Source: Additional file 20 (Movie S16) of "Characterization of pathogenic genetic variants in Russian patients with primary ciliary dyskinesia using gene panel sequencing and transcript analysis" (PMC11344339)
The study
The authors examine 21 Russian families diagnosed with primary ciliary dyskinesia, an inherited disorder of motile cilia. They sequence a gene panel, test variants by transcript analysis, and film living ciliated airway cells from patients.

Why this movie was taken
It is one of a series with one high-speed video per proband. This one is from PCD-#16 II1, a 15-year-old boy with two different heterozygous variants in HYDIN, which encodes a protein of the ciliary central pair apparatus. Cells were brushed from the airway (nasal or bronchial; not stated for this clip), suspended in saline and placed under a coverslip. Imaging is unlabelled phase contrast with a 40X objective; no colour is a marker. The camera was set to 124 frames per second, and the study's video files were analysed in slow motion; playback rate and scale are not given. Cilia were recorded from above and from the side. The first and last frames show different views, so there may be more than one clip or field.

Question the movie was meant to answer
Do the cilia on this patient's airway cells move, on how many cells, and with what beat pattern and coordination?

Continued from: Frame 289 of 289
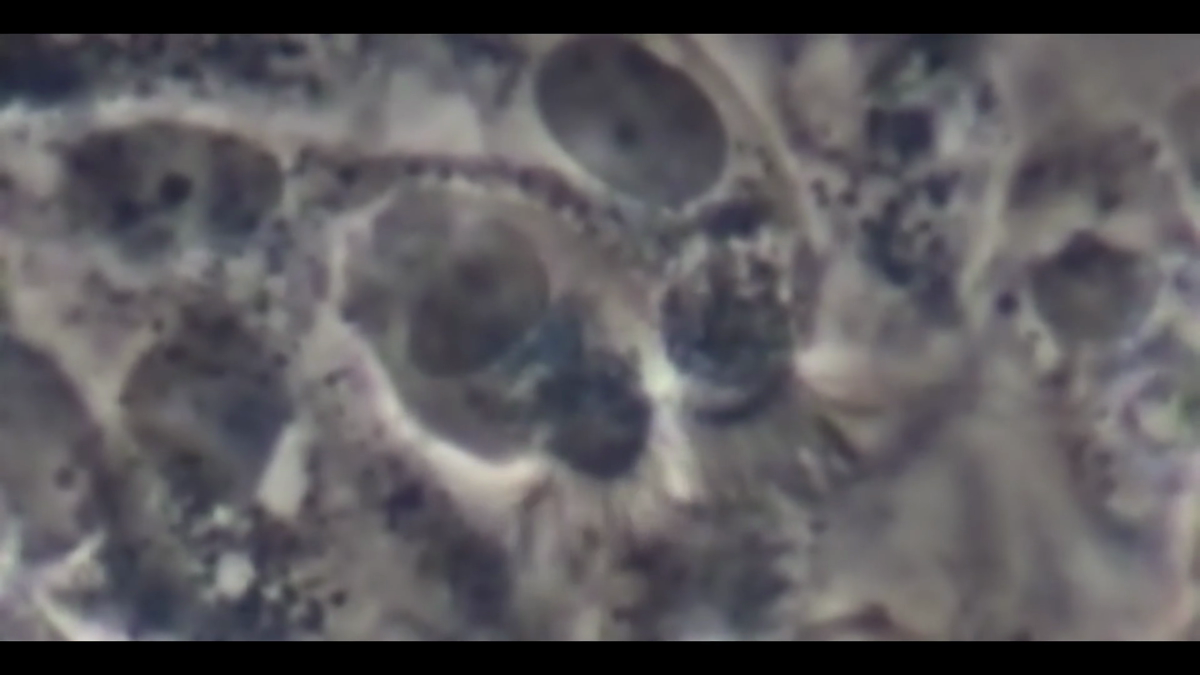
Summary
Each motile cilium bends when dyneins slide its outer doublets. The central pair, with HYDIN's C2b projection, helps time which dyneins pull, and neighbouring cilia normally coordinate to move mucus. In the first field (frames 1–145), two facing fringes beat without a pause while cell bodies and ciliary bases held still. The central cell cycled about every 16–17 frames and most of its lower neighbour about every 13, with slower, irregular movement at the neighbour's far end. Many shafts leaned as straight rods, but tips folded into low, arched streaks, most clearly at 9–12 and 144–145. A different field follows from 146 to 289. There, cilia on a dark rounded cell swung between lying low and standing outward about every 24 frames, regularly at the flanks of the fan and more loosely beneath the cell. The granular neighbour's streaks only swayed slightly. I could trace no long wave along a fringe and saw no directed particle transport.

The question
Partly answered. Cilia clearly move on three cells or clusters: two facing fringes and the dark rounded cell. The granular neighbour's streaks show no beat of their own, and the fraction of motile cells cannot be counted. Rhythms differ: about 16–17, 13 and 24 frames per cycle, or roughly 7–8, 9–10 and 5 Hz if each movie frame is one camera frame, which is not stated. Many shafts tilt with little curvature, but the streaks at 9–12 and 144–145 and arching cilia at 245 and 266–270 argue against uniform stiffness. Cilia bunch locally; two tufts on the central cell gathered within about two to five frames of each other at 73–109, but no long wave follows, suggesting poor coordination. HYDIN patients elsewhere show stiff, uncoordinated or circling cilia (PMC11369241), sometimes nearly static ones (PMC11601013); this is compatible with a milder form but proves nothing. Overlap and viewing angle hide complete strokes, and no healthy control is shown.

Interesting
First, adjacent cells differ. The two facing fringes keep separate rates, and the dark cell beats while the granular neighbour's streaks merely sway in its rhythm. Uneven residual function, cell damage, or streaks that are not cilia could explain this. Confidence is high for the different rates, low for cause. A viability dye, then tubulin and SPEF2 staining, could test it; SPEF2 is lost from cilia when HYDIN is missing (PMC11369241).

Second, cilia bunch in small groups without a long wave. Sticky mucus or short-range fluid coupling could join neighbours while central-pair defects disturb longer coordination. Confidence is moderate for bunching, low for cause. Washing away mucus and comparing phase maps with control cells would help.

Third, particles near beating cilia do not travel, so motion may be inefficient. They may instead be stuck or confined by the coverslip. Confidence is high for the observation, low for impaired clearance. Fluorescent beads over re-differentiated air–liquid interface cultures, from patient and control, would measure transport.

